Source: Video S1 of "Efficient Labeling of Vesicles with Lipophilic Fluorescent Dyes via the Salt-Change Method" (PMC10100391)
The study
The authors stain preformed vesicles, including cell-derived vesicles (CDVs) and extracellular vesicles, with lipophilic membrane dyes, and test how the salt concentration of the staining buffer affects labelling.

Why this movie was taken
It is a side-by-side comparison of two procedures on CDVs made from human natural killer cells. No cells are filmed. Left, "Direct staining": DiI applied in PBS with 150 mM NaCl. Right, "Salt change": DiI applied in low-salt buffer (below 20 mM NaCl), then NaCl raised to about 150 mM. Both samples were passed through a 0.2 µm syringe filter before imaging. White signal is DiI fluorescence, seen by TIRF microscopy near the glass surface. The vesicles are probably free-floating rather than antibody-captured, but this is not stated for this file. The printed clock runs from 0.00 to 4.47 s over 150 frames, about 0.03 s apart. The scale bar length is not stated for the movie (10 µm in the matching figure).

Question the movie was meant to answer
Do the number, brightness and motion of fluorescent particles differ between the two staining procedures, and if so how?

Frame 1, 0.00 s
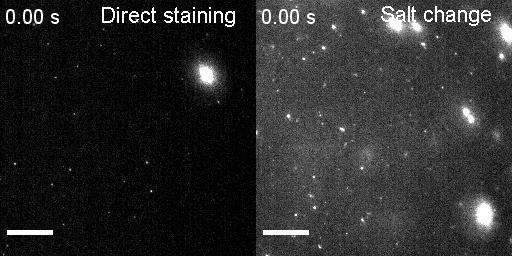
Cell-derived vesicles are closed lipid bilayers, usually made by forcing cells through small pores; these come from natural killer cells and keep pieces of their membrane. DiI is a cationic dye with two long hydrocarbon tails, dim in water and bright once the tails insert into a bilayer. Salt probably decides where the dye goes: at 150 mM, ions screen its charge, so DiI molecules can clump together and also feel less pull from the negatively charged vesicle surface. In low salt they should repel one another and reach membranes more readily. The test is whether delaying physiological salt leaves more vesicles labelled, and how those particles move by Brownian motion near the glass.

Already, the directly stained sample shows only sparse, faint points and one very bright body, whereas the salt-change sample holds many more particles of widely varying brightness, including a touching pair. Its diffuse patches and raised background probably come from vesicles deeper in solution or unbound dye, though unequal display scaling could contribute. The largest bodies in both samples may be vesicle clusters or dye aggregates that formed after the 0.2 µm filter; glare exaggerates their size. DiI alone cannot separate vesicles from aggregates, and one frame cannot show motion.

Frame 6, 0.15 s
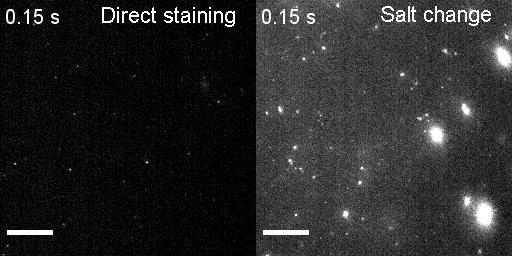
Brownian motion is now visible in the salt-change sample: many labelled particles shift, appear or vanish between neighbouring frames, as expected for vesicle-sized objects free in water. Much of the flicker is probably axial, because TIRF excitation fades within roughly 100-200 nm of the glass. One particle brightens almost in place over 0.06-0.12 s, as if settling toward the surface, and the small neighbour of the large, stationary lower body dims and returns. The touching pair blurs into one spot, dims, then brightens and elongates again, which suggests tumbling or height changes rather than membrane fusion.

In direct staining, the bright body shrinks to a small spot within 0.03 s, rebrightens partly at 0.06 s and is very faint by 0.15 s. Such reversals fit a body moving in height above the glass better than one breaking up. What remains is mostly faint, fixed points, probably adsorbed dye or dimly labelled vesicles. Two of them go dark abruptly by 0.15 s, as a few dye molecules would if they bleached, blinked or came off the glass. The salt-change sample therefore holds far more visibly mobile labelled particles, though DiI still cannot prove that each is a vesicle.

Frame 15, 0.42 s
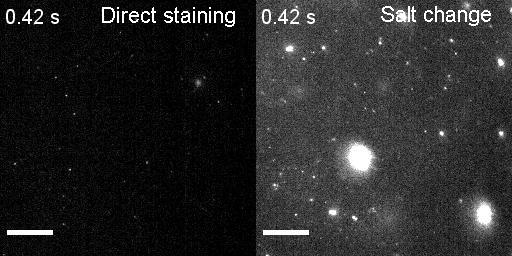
The largest DiI-labelled bodies change brightness far more than position over these tenths of a second, probably because small height changes matter more near the glass than small sideways steps. In the salt-change sample, one body near the centre builds from haze to a spot by 0.24 s, flares at 0.30 s, shrinks by 0.33 s and flares again by 0.42 s, while moving little sideways. Another collapses to a point by 0.18 s and stays faint nearby. Steep TIRF illumination would turn a height change of a few hundred nanometres into such swings; swelling or bursting would not readily reverse this way. The lower-right body stays bright, as if adsorbed, though its neighbour is gone by 0.18 s. Smaller particles rearrange too quickly to track reliably, consistent with faster diffusion.

The directly stained bright body is still present: it rebrightens at 0.18 s, dims to haze, brightens again near 0.39 s and drifts slightly. Most other points there are fixed, but a few faint spots appear for only a few frames, such as one at 0.27-0.36 s, so dim labelled particles probably do visit this glass, just rarely. The contrast in mobile particles holds.

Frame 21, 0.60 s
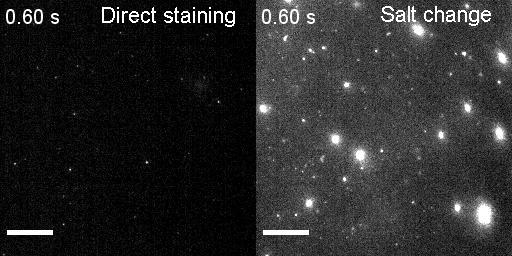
The salt-change sample keeps exchanging labelled particles with the solution above. Between 0.45 and 0.60 s, new particles light up beside the central body and the adsorbed lower-right body, while a particle to the right of the central body brightens by 0.48 s and is lost after 0.51 s. Several bright particles now share the field, probably vesicles or small clusters diffusing into the TIRF layer; this is turnover, not new staining. The central body peaks near 0.51 s, then shrinks to a modest spot by 0.60 s with almost no sideways movement, again favouring a change in height. Small particles nearby could be passing or shed; two dimensions cannot decide.

Direct staining is not devoid of mobile particles: a close pair of spots at 0.48 s becomes one, shifts slightly, and vanishes by 0.60 s. It may be two particles or one that moved during exposure, so fusion is not shown. The hazy body fades, and most remaining points stay fixed.

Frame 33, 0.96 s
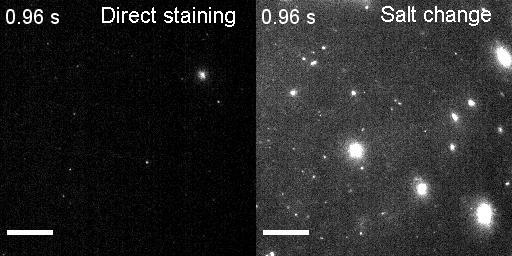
The brightest DiI-labelled bodies in both samples keep bobbing above the glass, each on its own schedule. In the salt-change sample the central body brightens at 0.72 s, shrinks to a point by 0.78 s, flares most strongly at 0.87 s, is a point again at 0.90 s and returns by 0.96 s; a right-edge body peaks near 0.84 s, and the one above it only at 0.96 s. The lone directly stained body climbs from 0.78 s, peaks at 0.84 s and has collapsed by 0.87 s. Such unsynchronised swings argue against lamp or focus drift and favour separate height changes, some completed within one 0.03 s frame.

Several right-hand particles persist while changing brightness, so some apparent arrivals were probably the same bodies returning. The adsorbed body's neighbour is lost after 0.72 s, but a neighbour is there again at 0.93 s; whether it is the same particle cannot be told. Near the upper edge, two bodies seen apart at 0.75 s merge into one glare at 0.84 s and several spots reappear by 0.90 s, so chance neighbours hidden by glare explain this better than breakup. Direct staining still shows just one conspicuous changing body. Two of its fixed points go dark in single steps, near 0.75 and 0.93 s, as a few adsorbed dye molecules might when they bleach or detach.

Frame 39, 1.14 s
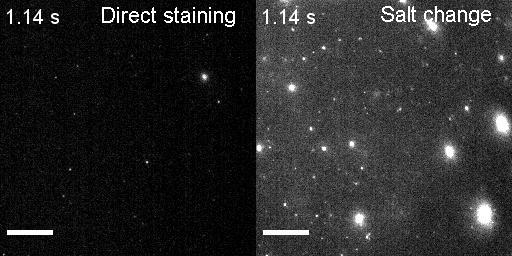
The salt-change sample is behaving like a freely diffusing suspension, with labelled particles both joining and leaving the layer near the glass. A body low in the field, below the central one, rises from haze at 0.99 s to a bright spot by 1.11 s, and the right-edge body brightens at 1.05 s, dips at 1.08 s and is very bright by 1.14 s, so both probably move toward the surface, the second unevenly. The body between the central and adsorbed ones is bright at 0.96 s, shrinks abruptly by 0.99 s and does not return, so it has probably left. The central body swings faster, flaring at 1.05 s and shrinking by 1.11 s.

These bright bodies need no tether. If the bar is 10 µm, the central body and the directly stained one have each spread sideways at roughly 1-2.5 µm²/s, and a free 200 nm sphere in water should manage about 2 µm²/s. They are therefore probably near filter-pore size and look larger because of glare. Of the brightest bodies only the lower-right one stays put, wandering less than 0.1 µm, as if adsorbed.

The directly stained body nearly vanishes at 1.02-1.05 s, then returns close by, so it too probably moves freely. The other visible points there remain fixed.

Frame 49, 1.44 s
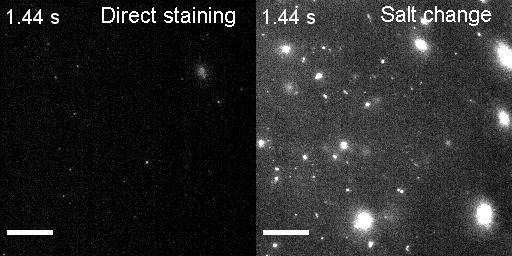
The salt-change suspension is still exchanging labelled particles with the solution above, and losses and returns now separate more clearly. The central body flares at 1.17 s and fades to haze soon after 1.26 s. The bright body just inside the right-edge one flares at 1.20 s, dims by 1.26 s, flares again at 1.32 s and is weak from 1.35 s, reaching haze by 1.44 s, so it probably approaches the glass twice before diffusing up out of the TIRF layer. The low body does the reverse: it is barely detectable at 1.20 s but very bright near the same place at 1.44 s, while a separate haze sits about 6 µm to its side, if the bar is 10 µm. Bright visitors at the upper left (1.23 s) and beside the right-edge body (1.35 s) are gone within about 0.06 s. A hooked streak at 1.23 s is probably a small particle wandering during one exposure.

The directly stained body flares at 1.26-1.29 s and is nearly dark by 1.32 s. Fixed points occur in both samples, so they do not distinguish the procedures: direct staining is short of mobile, labelled particles.

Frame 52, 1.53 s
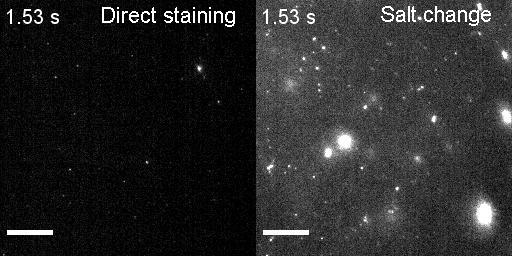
The large bodies in the salt-change sample still behave as independent free particles. The low body is lost between 1.44 and 1.47 s, leaving a dim, ragged patch of points beside its old position through 1.53 s. A free 200 nm particle would move roughly 0.3 µm vertically in one frame, enough to leave the TIRF layer; the patch may be small neighbours unmasked by lost glare, though breakup is not excluded.

The central body flares at 1.50 s and then shrinks, while its lower-left neighbour brightens at 1.47 s, dims, and rebrightens by 1.53 s. Their spacing widens from about 3 to 4 µm, if the bar is 10 µm, so they are separate bodies. The right-edge body fades as the one below it brightens.

The directly stained body condenses from haze to a compact spot. Such blur suggests that some light reaches beyond the thin evanescent layer, so my height readings probably mix focus with illumination, unless the haze is a loose aggregate.

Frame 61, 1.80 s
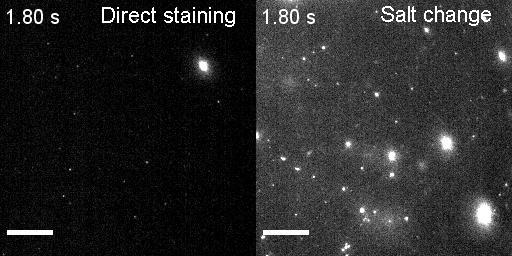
The salt-change suspension shows what one labelled particle probably does as it nears and leaves the glass. A hazy body right of centre condenses to a spot by 1.56-1.62 s, flares at 1.68 s, shrinks by 1.71 s and is haze again at 1.74 s, almost in place. That near-symmetrical sequence fits a brief approach and retreat better than bursting, which should not restore the starting state. The body above the centre flares similarly at 1.71 and 1.77 s.

The central pair closes to about 3 µm by 1.62 s, is unresolved beneath a single flare at 1.65 s, then is apart again by 1.68 s and about 6 µm apart by 1.74 s, if the bar is 10 µm. They probably diffuse independently, with no sign of fusion or a shared tether, and the left one is then lost. Haze persists low in the field, but it lies to the side of where the low body was, so it is probably another particle above the focal layer.

Direct staining still shows one conspicuous moving body, flaring at 1.56-1.62 and 1.74 s while drifting about 1 µm.

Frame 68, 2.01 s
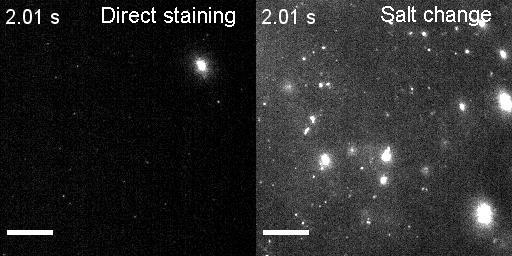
The salt-change sample's large and small labelled particles keep different paces, as Brownian motion predicts if brighter bodies are larger. The body right of centre stays bright to 1.86 s, shrinks by 1.92 s and is haze from 1.95 s, staying within about 1 µm if the bar is 10 µm. Small points near it rearrange between successive frames and are hard to match. Several appear as its light fades, but many lie micrometres away while its haze persists, favouring independent vesicles or dye particles over breakup.

Below the upper-right body, another rises from faint haze at 1.86 s to very bright by 2.01 s, dipping at 1.95 s, so its probable approach to the glass is not smooth. The adsorbed body barely changes.

The right-of-centre body has now gone from haze to bright and back twice in nearly the same place, so it probably keeps hovering around the focal layer rather than passing through once.

Direct staining's one conspicuous body dims at 1.92-1.95 s and flares at 1.98 s, with no comparable small mobile particles appearing.

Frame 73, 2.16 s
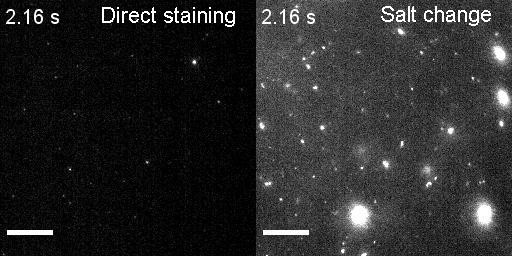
The salt-change suspension keeps renewing its near-glass population while one large body surges. Low in the field, a compact spot holds nearly the same place from 2.04 s, dims at 2.10 s, then becomes one of the brightest bodies by 2.16 s. It lies where the low body was last bright, so it may be that body returning, although half a second out of sight leaves identity uncertain. The left-central body does the opposite, bright at 2.04 s, a small spot at 2.07 s and lost by about 2.10 s, so it has probably diffused away. Right of it, a close pair dims after 2.01 s and one body appears nearby at 2.10 s; its identity is uncertain, so fusion cannot be inferred. The adsorbed body is unchanged.

The directly stained body shrinks and dims to 2.13 s, drifts about 1.5 µm if the bar is 10 µm, then recovers slightly. Two fixed points there brighten in place, probably a few adsorbed dye molecules blinking rather than vesicles arriving.

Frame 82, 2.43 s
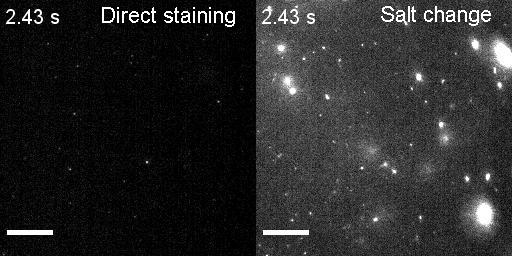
Height above the glass continues to control which DiI-labelled particles appear, and direct staining's only conspicuous mobile body is now almost out of view. It brightens modestly to 2.25 s, far below its earlier flares, dims at 2.28 s, spreads into weak haze by 2.34 s and is barely detectable at 2.43 s, leaving mostly fixed points. It has probably drifted out of focus, not lost its dye.

In the salt-change sample, the low body collapses to a small spot by 2.22 s, with a separate haze about 4 µm beside it if the bar is 10 µm. The central body flares at 2.22 s, then several spots occupy its area at 2.25 s; some were already nearby, so breakup is unproven. The lower right-edge body is gone by 2.34 s and the upper surges at 2.40-2.43 s, but that order alone does not show merging. Two of the small points that had held their places, one at the left and one at the lower left, go dark near 2.3 and 2.45 s, as adsorbed objects might if they bleached or detached. Meanwhile, compact particles emerge at the upper left, including a close pair, as the suspension keeps resupplying the surface layer.

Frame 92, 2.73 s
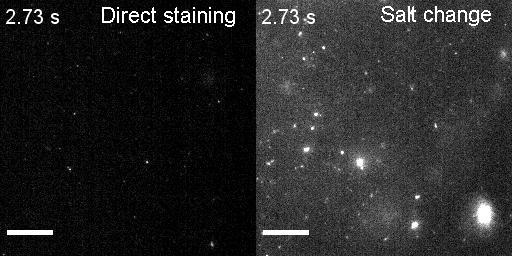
The salt-change suspension loses most of its bright bodies on the right while smaller labelled particles gather at left-centre. Such number fluctuations are expected when few particles occupy the thin visible layer, so one frame is a poor measure of labelling. A bright low body surges at 2.46-2.52 s, shrinks abruptly by 2.55 s and leaves only haze in the area by 2.73 s; it lies several micrometres from the earlier low body, if the bar is 10 µm, and nearer the lingering haze, so it may be that hazy particle coming down to the glass. The right-edge body fades from 2.52 s to haze, so both have probably moved out of focus. A bright visitor above the centre at 2.58 s is gone by 2.61 s. Right of centre, neighbouring spots crowd together at 2.58-2.64 s and two lie apart at 2.67 s: a passing encounter or exchange, with no evidence of fusion. The adsorbed body stays unchanged.

The directly stained body persists as weak haze, but a compact, slightly elongated spot appears far below it by 2.73 s, probably another mobile labelled particle reaching the glass.

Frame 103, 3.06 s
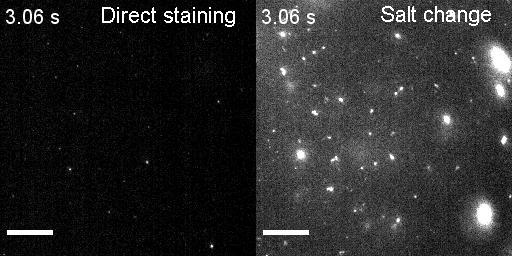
The salt-change suspension refills its right side within 0.33 s, confirming that the earlier loss was a fluctuation in particles near the glass rather than loss of dye. A body right of centre appears by 2.79 s and stays, dimming and brightening with little sideways drift. The upper-right body condenses from haze by 2.79 s, stays modest to 2.94 s, then becomes very bright by 3.00 s, and the one beneath it surges by 3.06 s. Both probably move into the brightest, best-focused layer; their shared tilt is probably off-axis optical distortion. A neighbour touches the right-of-centre body at 2.88 s and is separate or gone by 2.94 s, so no fusion is shown. A body at the left flares at 2.85 s and leaves only small spots 0.03 s later. A few upper-left points stay fixed, probably adsorbed.

In direct staining, the new particle wanders over at least 2 µm at the lower edge, if the bar is 10 µm, drops out of view at 2.97 s and is back by 3.00 s. Sometimes it prints two spots in one frame, probably by moving during the exposure. It is therefore freely mobile, while the hazy body fades almost from view.

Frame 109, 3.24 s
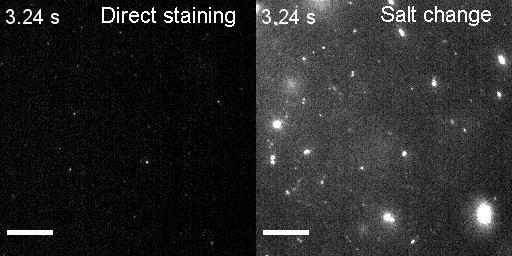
The salt-change suspension thins again on its right side, as several large DiI-labelled bodies probably diffuse out of the near-glass layer at different times. The right-of-centre body dims at 3.09 s, peaks at 3.15 s, then collapses to a spot by 3.18 s and faint haze by 3.21 s, drifting only slightly. The upper-right body stays bright to 3.12 s and shrinks most by 3.21 s, keeping its tilt as it does, as optical distortion would.

Below centre, one body flares at 3.12-3.15 s and is lost by 3.18 s; a small neighbour about 5 µm away, if the bar is 10 µm, then brightens. Its position favours a separate particle over a fragment. A close pair at 3.18 s becomes one bright spot as its partner dims and moves off, not fusion. The adsorbed body is unchanged.

In direct staining, the lower particle fades by 3.09 s and is out of view to 3.21 s, then a faint spot reappears within about 1 µm of its last position at 3.24 s, probably the same particle coming back toward the glass. Labelled visitors remain scarce.

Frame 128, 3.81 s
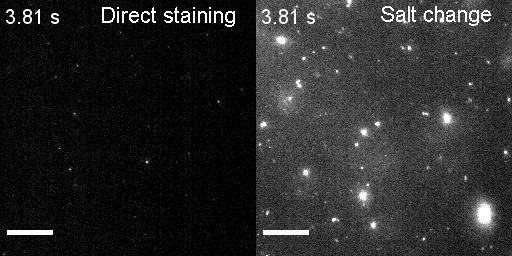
The salt-change suspension empties and refills its left-centre region as large labelled bodies probably diffuse away from and back toward the glass. One body there dims at 3.36-3.39 s, flares at 3.42 s, shrinks by 3.45-3.48 s, is bright again at 3.51-3.54 s and is a small spot by 3.57 s. A lower neighbour flares at 3.57 s, and both are gone by 3.60 s. By 3.72 s two bright bodies appear near the centre. The lower lies about 1.5 µm from the lost neighbour, if the bar is 10 µm, so it could be the same particle returning, while the upper is probably new and is smaller by 3.81 s. The adsorbed body stays bright and sharp throughout, so focus or lamp drift cannot explain the gap.

Meanwhile the right-edge body softens into haze from about 3.51 s, and another is bright right of centre by 3.81 s.

Direct staining has two brief visitors: the lower particle brightens at 3.27 s, again as two spots, and is gone by 3.33 s, while another touches the left edge at 3.30-3.33 s. The upper body remains weak haze to about 3.36 s. After that almost only faint fixed points remain, one of which lights for about 0.15 s, then shifts and disappears by 3.63 s, so the steady supply of mobile particles is missing there.

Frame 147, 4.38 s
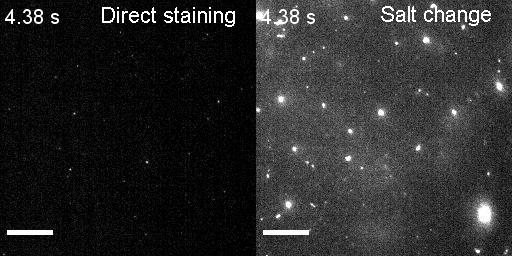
The salt-change suspension empties and refills again as labelled particles diffuse in and out of view. Below centre, a very bright body at 3.90 s is gone by 3.99 s, leaving few particles at left-centre. Two bright bodies are there by 4.08 s, scattered small ones by 4.20 s, and many compact spots by 4.38 s.

The right-of-centre body becomes haze by 3.90 s, and haze lingers there to 4.38 s. A compact spot sits beside or within that haze from 3.99 s to about 4.20 s, and a spot is there again at 4.38 s. Spot and haze are seen together, so they are probably different particles at different heights rather than one body going in and out of focus. Two touching left-edge spots at 3.90 s give way to one bright body at 3.99 s, but two separate spots lie nearby by 4.08 s, so fusion is not shown. The adsorbed body and several small points hold their places.

Direct staining shows faint fixed points and no clear mobile visitor; one point lights in place from about 4.05 to 4.17 s and goes dark again, more like adsorbed dye blinking than a particle passing. The supply of labelled particles, rather than how they move, is the clearer difference: a modest difference in display contrast could not hide so many.

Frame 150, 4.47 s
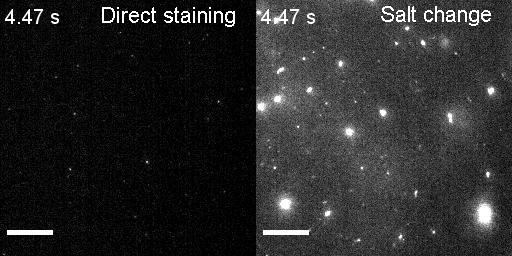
The salt-change suspension is still diffusing and exchanging labelled particles as the movie ends. The lower-left body nearly disappears at 4.41 s, then is back at the same place by 4.44 s and brighter by 4.47 s; a body left of centre also dims to a smear at 4.44 s and flares at 4.47 s. Brief dips like these fit vertical movement, not dye loss. Two spots below centre fade out, while a small point nearby holds its place, probably adsorbed.

The right-of-centre spot elongates at 4.41 s and resolves into a touching pair by 4.44 s, with haze persisting beside it, so at least three particles probably share this area at different heights; two close spots do not show one body splitting.

Direct staining ends with faint fixed points and no clear mobile particle. The salt-change sample thus shows many more mobile particles, of widely varied brightness, consistent with better dye delivery to membranes, though a dye-only control would be needed to exclude dye aggregates and an independent vesicle marker to count unlabelled or dim vesicles.

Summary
DiI is a cationic, two-tailed dye that brightens in bilayers. At 150 mM NaCl, screened dye molecules probably clump and feel less pull from negatively charged membranes. Low salt should keep them dispersed until they insert, before salt is restored.

The movie shows the outcome, not the staining. From 0.00 to 4.47 s, salt-change particles behave like a freely diffusing suspension: small ones rearrange between frames, while bright bodies flare, shrink and return independently, probably by moving through the near-glass layer. Local populations fluctuate, emptying on the right by 2.73 s, refilling by 3.06 s, and turning over at left-centre from 3.42 to 4.38 s. One body, lower right, stays bright and within 0.1 µm of its place throughout, so lamp or focus drift cannot explain these changes.

The directly stained sample shows mainly one fluctuating body, which fades to haze by 2.43 s, a second particle that comes and goes at the lower edge from 2.73 to 3.30 s, a few visitors lasting 0.1 s or less (0.36-0.57, 3.30 s), and faint fixed points, some of which switch off or on in single steps. Neither sample shows proven fusion, bursting or breakup.

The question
Yes, the number of mobile particles clearly differs. At matched detection, the salt-change sample shows about 24 non-fixed bright spots per frame (never fewer than 12), and direct staining about one, with none in roughly a third of frames. A faint camera pattern shared by both panels suggests their display contrast differs less than two-fold, which this comparison allows for; even a twice stricter cut for salt change leaves about 11 against one. Brightness differs in the population, with many salt-change particles of widely varied brightness, but not in the maximum: direct staining's brightest body rivals salt-change bodies. Motion does not clearly differ. If the bar is 10 µm, tracked bright bodies in both samples spread sideways at roughly 1-3 µm²/s, near the 2 µm²/s expected for a free 200 nm sphere, and both contain fixed points. Direct staining offers too few particles for a proper comparison. One field each and no dye-only control leave vesicles and dye aggregates unseparated; for DiI and similar dyes, aggregates can match labelled vesicles in brightness and scatter (PMC10390660).

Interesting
1. The brightest bodies look micrometres wide yet move like objects near the 0.2 µm filter size (direct body 0.00-2.31 s; central salt-change body 0.21-1.05 s). Glare and defocus probably inflate them, so clusters formed after filtering are not required; heavily labelled vesicles or dye aggregates of that size remain possible. Confidence that they are near filter size: moderate. Track more particles with a stated scale bar, compare filtered dye alone, and co-label a vesicle membrane protein.

2. Direct staining's fixed points are probably a few adsorbed dye molecules rather than vesicles or camera pixels: they go dark in one step (0.15, 0.75, 0.93 s), some blink, and the other sample shows nothing at the same camera positions. Some salt-change points also go dark (near 2.3 and 2.45 s). Confidence that they are in the sample: fairly high; that they are dye: moderate. Image blank buffer and dye alone, and count bleaching steps.

3. Salt-change particles form brief pairs that separate or lose a partner (2.64-2.67, 2.88-2.94, 3.18 s). This could be weak stickiness after salt screens repulsion, but chance overlap is likelier. Confidence in attraction: low. Stain two batches in different colours, mix them, and measure co-diffusion against salt and dilution.

